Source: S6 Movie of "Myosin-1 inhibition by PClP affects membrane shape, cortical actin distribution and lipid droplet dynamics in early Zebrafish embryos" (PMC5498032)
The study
The authors treat 1-8 cell zebrafish embryos with PClP, a drug that inhibits the motor activity of myosin-1 (a link between membrane and actin), and examine cell division, blastodisc shape, cortical actin and lipid droplets.

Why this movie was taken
It is the second example of lipid droplet tracking on either side of the first cleavage furrow. Live embryos are held in low-melting agarose and seen from the side in bright field, without a fluorescent marker. Left: control; right: PClP (labelled "PCIP"; 2.5 µM in this study, added around when the first furrow forms). Insets at the top left of each panel show the whole side-facing blastomere region. Coloured lines are computer-drawn tracks of lipid droplets, not a stain. Scale bars 50 µm. The caption gives one image every 8 s; the printed clock runs from 0.0 to 34.4 min, which over 289 frames is nearer 7 s per frame, so the exact interval is unsure.

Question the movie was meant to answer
How do lipid droplets near the first cleavage furrow move in control and PClP-treated embryos, and does their movement differ?

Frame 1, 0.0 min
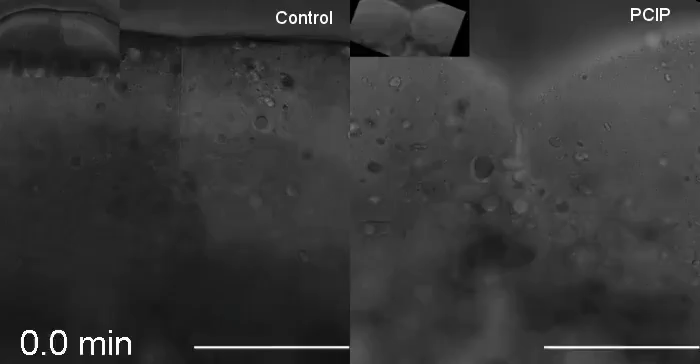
The first cleavage is splitting the blastodisc, the yolk-poor cytoplasm on top of the zebrafish egg, into two blastomeres that stay open to the yolk below. In zebrafish, an actomyosin-II band and microtubules at the division plane drive the furrow inward, and added membrane then builds the new walls between the cells. Myosin-1 motors link membrane to cortical actin, so blocking them with PClP could alter cortical tension, furrow shape and the cytoplasmic flow these drive. Lipid droplets, maternal fat stores visible here because they refract light differently from cytoplasm, report that movement. They may drift with flow or be moved by the cytoskeleton; their recruitment into the zebrafish blastodisc needs actomyosin turnover but not microtubules (PMC4650301).

At the start, the two embryos differ in form. The control blastodisc has a smooth, gently domed surface, yet a thin straight line already runs about 30 µm yolkward from it, so its blastomeres are probably separated there by apposed membranes. Another control in this study looks like this roughly 15 min after its first furrow. The PClP embryo has an open notch between two rounded blastomeres, with droplets of very different sizes, including a large one near the furrow base. Stage or viewing angle may explain this as well as the drug. One still image shows no motion, and no tracks are drawn yet.

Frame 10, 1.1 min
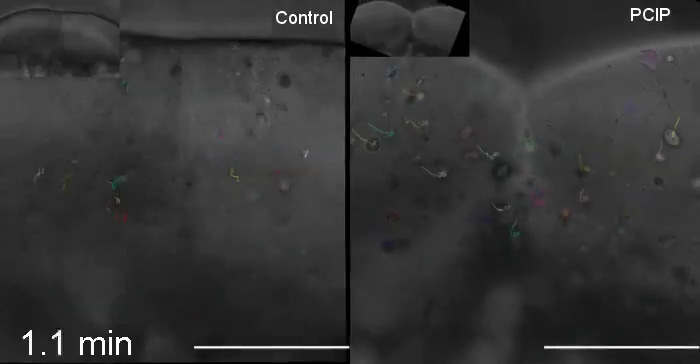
Droplets in the two embryos already move differently. In the control they mostly jitter in place: the new tracks are short and kinked, as expected for small particles nudged about in crowded cytoplasm with little net flow. In the PClP embryo many tracks are longer and smoother. Droplets in one blastomere travel inward toward the furrow and slightly yolkward, while several in the other travel mainly yolkward. Going by the scale bar, the longest paths are roughly 6-8 µm in about a minute, or near 0.1 µm/s.

Neighbours sharing a direction suggests that cytoplasm is carrying them, probably driven by the cortex reshaping around the cleft. Motors pulling each droplet cannot be excluded, and a small settling of the whole embryo could add to the shared yolkward component.

The cleft itself barely deepens. The PClP view changes abruptly just after the start, and a large control droplet fades late, probably through refocusing, so neither counts as transport. The control still shows no open cleft, so stage remains an alternative to a drug effect.

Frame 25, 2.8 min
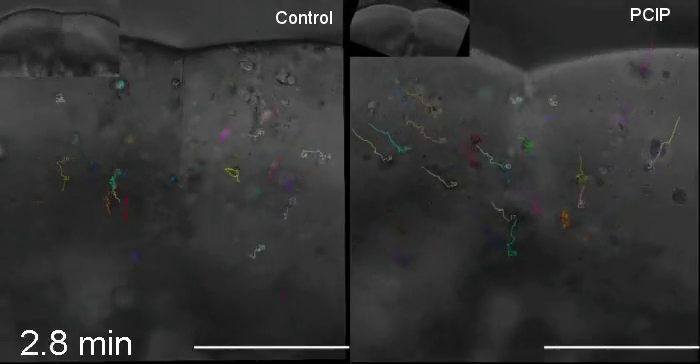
In the PClP embryo the two blastomeres appear to be flattening against each other: the cleft floor rises by about 3 µm while the shoulder of one blastomere sinks by about 4 µm, so the notch becomes shallower. In normal zebrafish cleavage, neighbouring cells also press together after the furrow cuts in, so this need not be a drug effect. Just beneath the sinking shoulder, a droplet moves yolkward as the surface drops, suggesting that cortex and cytoplasm move together.

Deeper droplets keep their headings toward the furrow and yolk, but slow. Two tracked paths beside the furrow add about 6 µm in 1.7 min, roughly half the earlier speed, and the large droplet in the other blastomere nearly stops after about 2.3 min. Flow that fades as reshaping eases would explain this.

The control does the opposite: its surface dips by about 3 µm over the straight boundary while its shoulders hold, so cortex at the division plane is probably being drawn in again. Because the boundary beneath is already formed, this is not a late first opening of the furrow. Its tracks lengthen but stay kinked and poorly aligned: some droplets drift yolkward, one away from the division plane.

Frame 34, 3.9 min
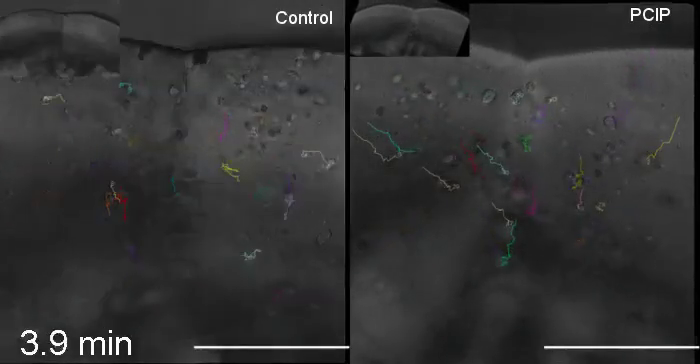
The PClP cleft keeps closing from its floor: the notch rises by about 4 µm while the far shoulder barely moves, so the blastomeres are probably still pressing together as their outward rounding relaxes. This extends the flattening seen earlier but does not show that the furrow's deeper membrane has retreated.

Cytoplasmic transport beneath has almost stalled. Most of the long inward paths gain little or no net length, and their ends become knots of small back-and-forth steps. One droplet below the furrow still creeps yolkward, by a few micrometres. Because transport fades while the surface is still changing, local cortical flattening alone may not drive the deeper flow.

Control droplets remain uncoordinated. One moves about 4 µm toward the surface, another drifts away from the division plane, and others jitter, which argues against a single bulk flow. The control dip does not deepen clearly. Droplets that appear or vanish in both embryos probably reflect focus or illumination changes, including a brief control brightening, rather than transport.

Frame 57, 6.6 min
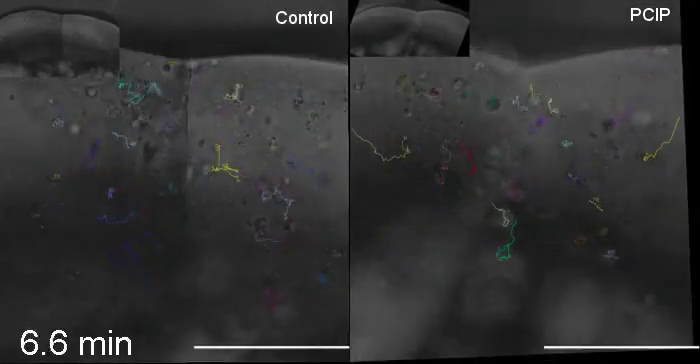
The PClP cleft stops closing and reverses slightly: late in the interval its floor sinks by roughly 2-3 µm, and several droplets just beneath it move yolkward by a similar amount. Deeper droplets hardly shift, so this looks like local coupling of cortex and superficial cytoplasm, possibly renewed contraction or adhesion at the cleft. However, the view also tilts and droplets change focus, so embryo rotation may contribute.

Deeper transport remains stalled. The droplet below the furrow circles within a few micrometres, and one long inward path turns back toward the surface, showing that the early shared flow has not resumed.

Control droplets become more mobile but still share no direction. Beside the division plane, a superficial track spreads sideways, while across it a droplet rises by about 6-7 µm late on, against the slight sinking of the surface. Local actin- or microtubule-based forces could explain such individual excursions, though a tracking mislink is possible for so abrupt a step.

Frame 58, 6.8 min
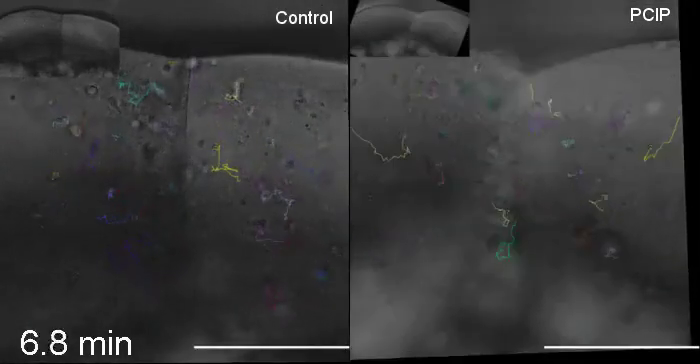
Neither embryo shows a clear new movement of cytoplasm in these roughly 12 s. In the PClP embryo the focal plane shifts abruptly: droplets on both sides of the furrow blur or vanish together and a different one appears deeper in one blastomere, so the lost tracks do not mean that droplets stopped or left. The cleft looks about 2-3 µm deeper and one shoulder higher, but both appear within a single frame and could come from viewing another depth of a curved furrow. A mottled column now runs yolkward beneath the notch, probably the division plane seen out of focus. Tracks that persist barely lengthen, so the stall in deep transport still stands.

Control droplets mostly hold position. The thin, straight boundary still runs tens of micrometres below the shallow dip, as it has since the start, so the two blastomeres remain separated there by closely apposed membranes. The shallow outer dip therefore says little about how far division has gone: a control furrow can be deep while its surface is almost flat.

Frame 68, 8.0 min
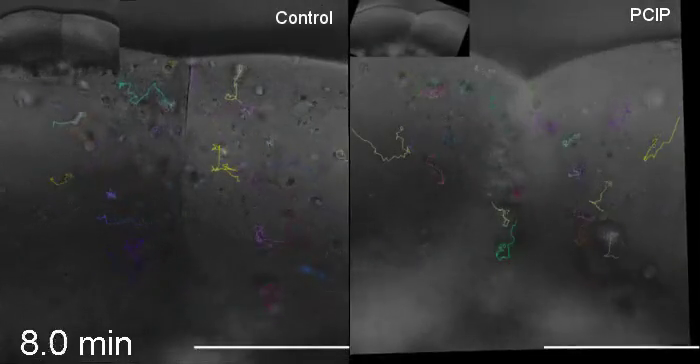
Droplet transport in the PClP embryo picks up again, but now mostly toward the surface, so the stall I described has partly lifted. In one blastomere the large droplet rises by about 3 µm and a tracked neighbour by about 4 µm, angling away from the furrow, with much of this early in the interval. Across the furrow, at least one track also extends upward and outward. The looping droplet below the furrow barely advances, which argues against a simple shift of the whole embryo.

The cleft looks slightly deeper and its shoulders more distinct, so renewed blastomere rounding may be drawing cytoplasm upward. In zebrafish, cytoplasm also streams from yolk to blastodisc, and motors remain possible. Sharper focus exaggerates the cleft change.

In the control blastomere left of the label-side partner, several droplets move roughly 4-6 µm toward the division plane, hinting at local coordination, while one across the plane rises. The apposed boundary persists without clear deepening.

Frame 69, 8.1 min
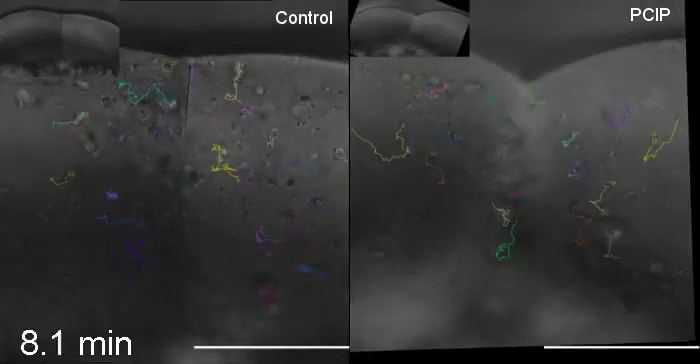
Neither embryo shows resolvable cytoplasmic movement over these roughly 6 s. Even the fastest early flow, near 0.1 µm/s, would carry a droplet only about 0.6 µm in that time, so this pause says nothing about whether the recent upward transport in the PClP embryo continues.

What changes there is the depth being viewed. Droplets on both sides of the furrow fade or appear together, and the mottled column beneath the notch blurs, while persistent tracks keep their shapes and the large droplet stays in place. The image border also shifts, so the embryo may have drifted or been realigned.

The notch and its rounded shoulders keep nearly the same outline despite this refocusing. That modestly supports the idea that the cleft really deepened earlier, probably through renewed blastomere rounding, rather than only looking deeper in sharper focus.

The control droplets and the apposed boundary between its blastomeres essentially hold position.

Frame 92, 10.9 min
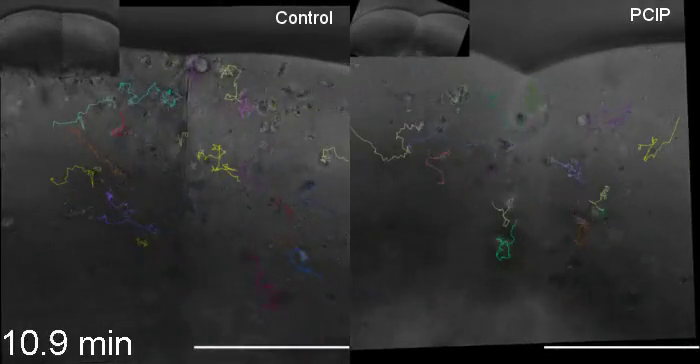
Droplets in one control blastomere now travel together toward the division plane, strengthening the earlier hint of local coordination. One path climbs about 10 µm toward the plane and surface, another runs inward about 7 µm, and a longer one heads inward and yolkward. Since they share the plane as a destination but differ in depthwise direction, simple embryo drift fits poorly. Local flow or actomyosin forces could carry them; microtubule motors cannot be excluded, although depolymerizing microtubules or inhibiting the kinesin Eg5 did not stop droplet recruitment to the zebrafish blastodisc (PMC4650301). Across the plane, movement stays mixed. The large droplet that becomes clear at the top of the boundary may have come into focus rather than arrived.

In the PClP embryo, the upward and outward movement does not persist: tracked droplets on both sides shift roughly 5-8 µm toward the furrow, while the one below it still loops. The notch rises about 2-3 µm, mostly late, and one shoulder sinks, so the blastomeres are probably flattening together again. The large droplet leaves focus, ending its record.

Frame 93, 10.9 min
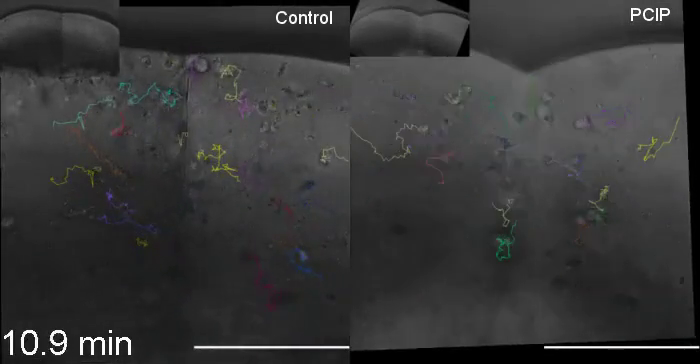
Neither embryo moves its cytoplasm measurably here: the printed clock does not advance, so at most a few seconds passed, and even the fastest flow seen earlier would carry a droplet well under 1 µm. This neither confirms nor ends the inward movement just described.

In the PClP embryo, the view shifts to another depth. Droplets just beneath the cleft and in both blastomeres sharpen or fade together, while the longest inward track and the loop below the furrow keep their shape and place. Several droplets beside the division plane become clearer, so the furrow region holds droplets at different depths. Their number in one view therefore cannot show whether transport is gathering them there.

The notch keeps its position and outline through this refocusing, which modestly supports a real recent rise of its floor, probably from blastomeres flattening together. In the control, the droplets and the apposed boundary stay put.

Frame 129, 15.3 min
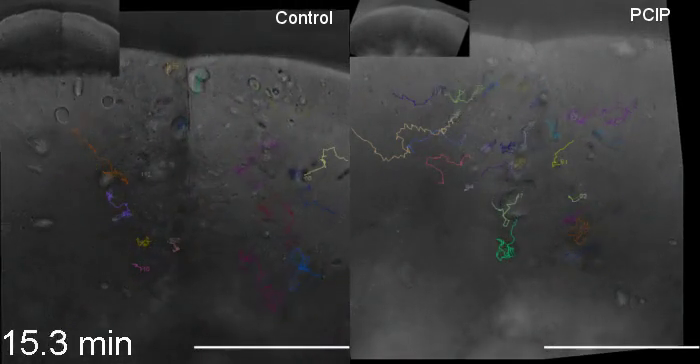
The PClP blastomeres flatten against each other until their open cleft almost disappears. Its floor rises by roughly 10 µm, mostly between about 11.7 and 13.2 min, while the far shoulder rises only about 3 µm, so embryo shift cannot explain it alone. As it closes, a thin line runs about 10 µm yolkward from the notch between 12 and 14 min, so the two cortices seem to press into an apposed boundary. Relaxing tension and stronger cell-cell contact are likely causes.

Droplets on both sides approach this furrow. One long path extends about 10 µm inward and upward, and a new one opposite runs about 9 µm inward and yolkward. The droplet below still loops, so the movement is regional.

The control briefly does the reverse: its dip deepens by about 4 µm by 13 min and mostly refills by 15.3, while the shoulders hold. A tracked droplet beside the boundary moves about 8 µm yolkward as the dip forms, so cortex and nearby cytoplasm are coupled. A droplet across the plane later drifts inward and yolkward by about 6 µm. Many control droplets look elongated or irregular, as zebrafish droplets do in their mobile, active state (PMC4650301), though focus also changes.

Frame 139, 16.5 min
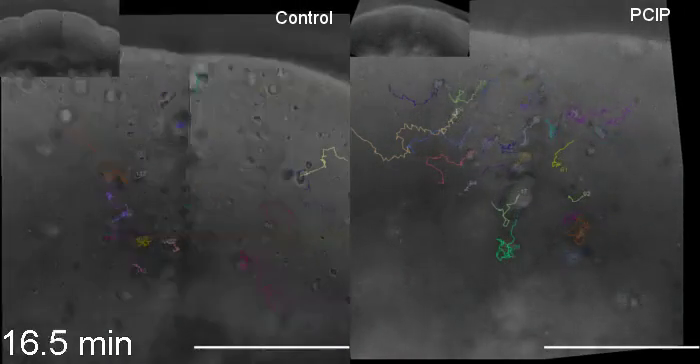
The control embryo begins a further cleavage. Shallow notches appear in its inset on both flanks of the central pair by about 15.4 min and deepen steadily, and the outer shoulder of the label-side blastomere sinks by about 3 µm while the surface over the old boundary rises slightly. This is probably the third cleavage, whose furrows the study marks at these sites in another control. Control droplets hold position; at 16.5 min the view changes, and ringed droplets become blurred spots in place, so the fading tracks are refocusing, not dispersal. The apposed boundary remains.

In the PClP embryo, droplet transport and surface reshaping slow. The approach to the furrow has nearly stalled: the long inward path and the one opposite gain almost no net length, and the droplet below the furrow stays in its loop. The surface is nearly flat, with only a faint dip. Transport easing once flattening ends fits flow driven by that reshaping, though motors that pause would look the same. The large body below the notch sharpens in place. The PClP inset stays smooth.

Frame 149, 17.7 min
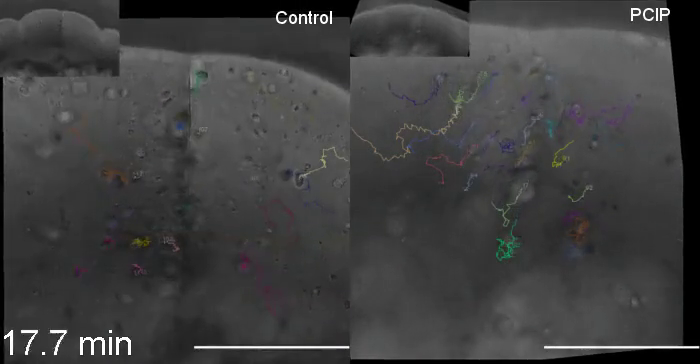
The control embryo is rounding up in a further cleavage. In its inset, the clefts flanking the central pair of cells deepen progressively. The outer surface of one central blastomere also curves down more steeply by about 2-3 µm while the surface over the old boundary stays level, as expected if cortical tension rises as new furrows cut in. Droplets beneath barely advance: most tracks stay compact, and those that sharpen do so in place through refocusing. Surface reshaping therefore need not stir the cytoplasm near the older boundary.

In the PClP embryo, the cap over the former cleft starts to dome: its surface rises by about 2-3 µm, less toward the flank, and several droplets beneath rise by roughly 2-4 µm, some also outward. Cortex and superficial cytoplasm therefore move nearly together. The looping droplet and other deep contents stay put, so whole-embryo drift fits poorly; local flow driven by renewed rounding is likely, though motors could contribute. The inset stays smooth, with no visible new furrow, but unmatched stage or view still prevents calling this a drug-induced delay.

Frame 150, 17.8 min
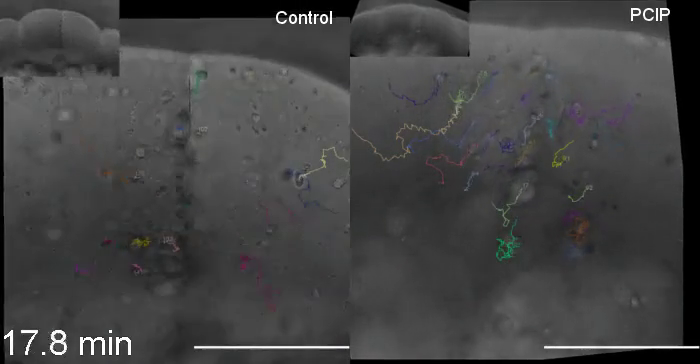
Neither embryo moves its cytoplasm measurably in these roughly 6 s, when even the fastest early flow would carry a droplet only about 0.6 µm. In the control, droplets on both sides of the division plane fade or sharpen together while the outer surface and the large droplet beside the boundary stay in place. This is a change of focal depth (perhaps with an image-compression refresh), not dispersal, and the tracks that fade do not mean that transport stopped.

The new view resolves the dark zone below the control's straight boundary into a row of small dark bodies running yolkward. They could be droplets lying along the apposed membranes or irregularities of the membranes themselves. Because they appear at once, they were probably already there, so they show neither fresh droplet recruitment nor deepening of the furrow.

The control's flanking clefts persist in its inset. The PClP embryo keeps its smooth surface and track shapes, so its slow upward creep is neither confirmed nor ended.

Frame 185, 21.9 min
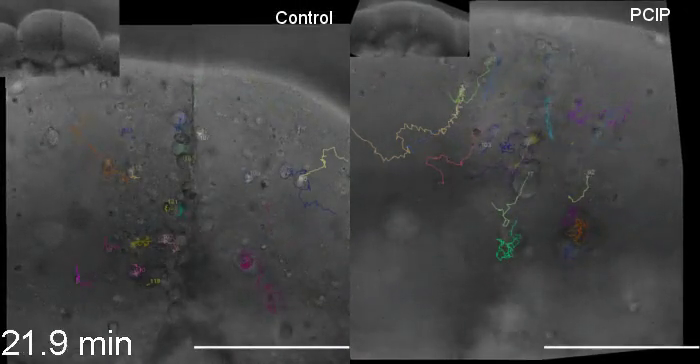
The control blastomeres round up further as the new cleavage proceeds, without much mixing of the cytoplasm beneath. The central pair bulges and the flanking clefts deepen; the outer surface of the label-side blastomere sinks by about 6 µm but only 3-4 µm beside the boundary, about 2 µm of both being a frame shift. Higher cortical tension probably drives this, yet most deeper tracks stay compact.

The row of small bodies along the control boundary resolves gradually into ringed droplets, mostly on one side. They sharpen largely in place, so active gathering there is not shown.

The PClP embryo now attempts a further division too. From about 18.5 min its inset shows a shallow step on each flank, clearest on one side, where the rising central dome meets a lower shoulder. These lie where the control's new clefts lie, but stay far shallower. The dome's surface rises by about 4-5 µm over one blastomere and 2-4 µm over the other. Two superficial tracks extend about 6 µm, at least one toward the surface, while the deep loop stays put. Cortical contraction lifting nearby cytoplasm would fit; focus changes explain several lost tracks.

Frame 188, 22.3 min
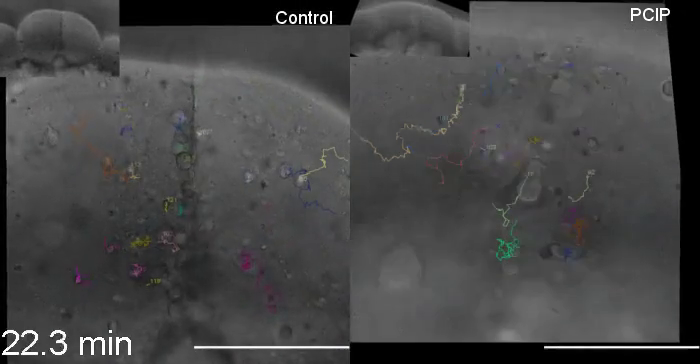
Neither embryo shows measurable cytoplasmic transport over these roughly 20 s. In the PClP embryo, persistent tracks, including the deep loop and the long inward path, keep their shapes. Two abrupt view changes, the stronger at the end, make several superficial tracks vanish while other droplets appear, so transport near the cortex has neither stopped nor started.

The new depth reveals more of the PClP cytoplasm's contents. The large pale body beneath the former cleft sharpens in place into an elongated, slightly angular outline, and a broader pale body with an angular edge appears deeper in one blastomere. They may be yolk globules, or large lipid droplets, since zebrafish droplets become irregular in their active state (PMC4650301); shape alone cannot decide.

The PClP surface near the former cleft blurs after this jump as the image border shifts, but the shallow steps flanking the central dome persist in the inset. They survive the refocusing, which supports a real, weak new furrow on at least the clearer flank. The control blastomeres keep their deep flanking clefts, and the droplets along their boundary stay put.

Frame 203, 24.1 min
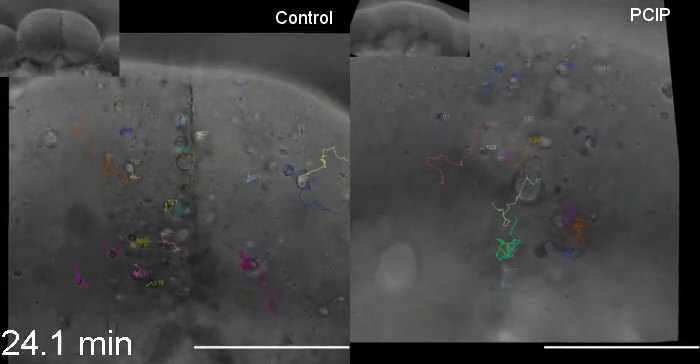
The control blastomeres stay strongly rounded, with the flanking clefts still deep, so the cortical tension of the new cleavage has not visibly relaxed. The outer shoulder of the label-side blastomere rises by only about 1 µm, all of it at a focus change near 23.1 min.

Cytoplasm beneath is nearly still: most control tracks stay compact, and droplets along the boundary sharpen as rings in place, so this adds no evidence of active gathering there. Zebrafish droplets are known to be rounder and more stable for a period that partly overlaps cleavage (PMC4650301), which fits this quiet, rounded phase.

In the PClP embryo, the deep loop and other persisting tracks gain almost no length. The long inward path disappears soon after the earlier refocusing, ending its record rather than showing a stop. The deep pale body now looks smoothly oval, so its angular edge was partly focus-dependent. The shallow steps flanking the central dome remain without deepening into open clefts like the control's, so this new furrowing looks weak rather than absent.

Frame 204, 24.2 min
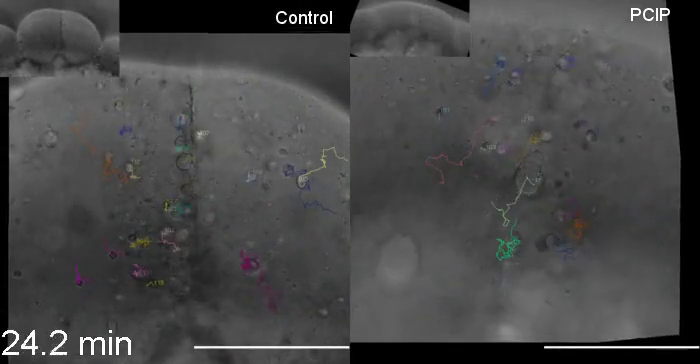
Neither embryo shows measurable cytoplasmic transport in these roughly 7 s. In the PClP embryo, droplets near the surface, the deeper droplets, the body beneath the former cleft and the pale oval body all shift surfaceward together by about 1.8 µm, as the image border also moves. Cytoplasm streaming or pulling by motors would be unlikely to move superficial and deep contents equally, so this is whole-embryo movement or image realignment. It would also require about 0.25 µm/s, more than twice the fastest flow seen earlier. The loop below the furrow and the other drawn paths stay where they were while the contents shift beneath them.

This differs from the earlier doming of the PClP cap, when superficial droplets rose with the surface but deep contents and the image border stayed still, so that rounding remains a fair reading. The shallow flank steps in the PClP inset do not change. Control droplets, the apposed boundary and the flanking clefts hold their positions, so the control stays rounded.

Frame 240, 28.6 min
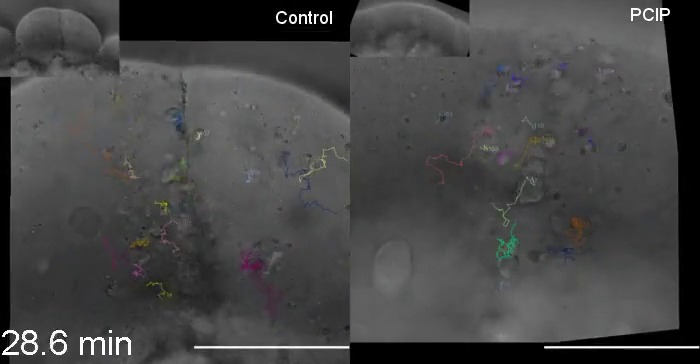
The older control boundary remains a site where droplets persist, with only slow, local transport around it. In the deeper cytoplasm of the blastomere away from the label, one track gains about 4 µm toward the boundary and yolkward, and a neighbour also lengthens, while most superficial tracks stay compact. Weak flow or motors could do this. The ringed droplets along the boundary blur together only near the end, as the boundary's appearance tilts, so this is refocusing or rotation, not dispersal. The central blastomeres stay strongly rounded between deep flanking clefts, and the outer shoulder makes no net rise. A dark smudge in one blastomere becomes a smooth disc about 10 µm across, with a fainter counterpart at similar depth across the boundary; one per cell suggests nuclei.

In the PClP embryo, superficial droplets and the deep oval body sink together by roughly 2-3 µm, mostly in one step near 26.7 min, so drift or realignment fits better than flow. One dark droplet seems to shift about 5 µm toward the furrow, exceeding that drift, though its identity is uncertain. The deep loop persists. The flank steps grow fainter by the end, as if the weak new furrows were relaxing.

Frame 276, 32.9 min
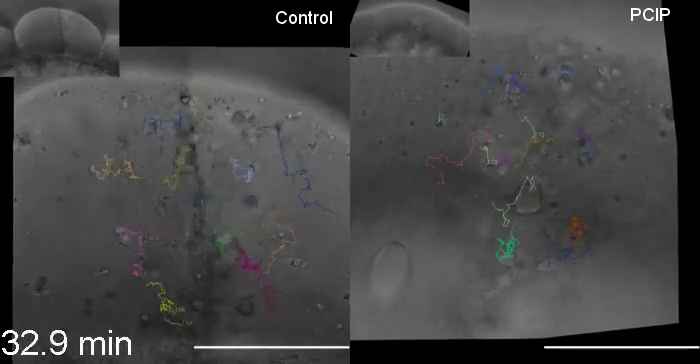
Control droplets now make longer individual journeys on both sides of the division plane, while transport in the PClP embryo stays weak. In the control label-side blastomere, one droplet travels about 10 µm toward the surface, drifting slightly away from the boundary, most of it in the first two minutes at roughly 0.07 µm/s. Across the plane, a large pale droplet moves surfaceward and toward the boundary by about 6 µm, while a deeper one loops and then heads about 9 µm yolkward. Opposite headings within one blastomere argue against drift or a single bulk flow. A return of the droplets' mobile, active state after furrowing, as described in zebrafish (PMC4650301), would fit.

Near the end the control view changes abruptly: many droplets appear under the cortex, the boundary looks straighter, and the surface lowers with the image border. This is refocusing and realignment, not gathering or settling.

In the PClP embryo, droplets at all depths sink yolkward together by about 2-3 µm, so about half of one droplet's 5 µm yolkward path may be drift. The deep loop and most other tracks stay compact. The flank steps disappear by about 30-31 min, leaving a smooth dome: the weak new furrows have flattened without an open cleft.

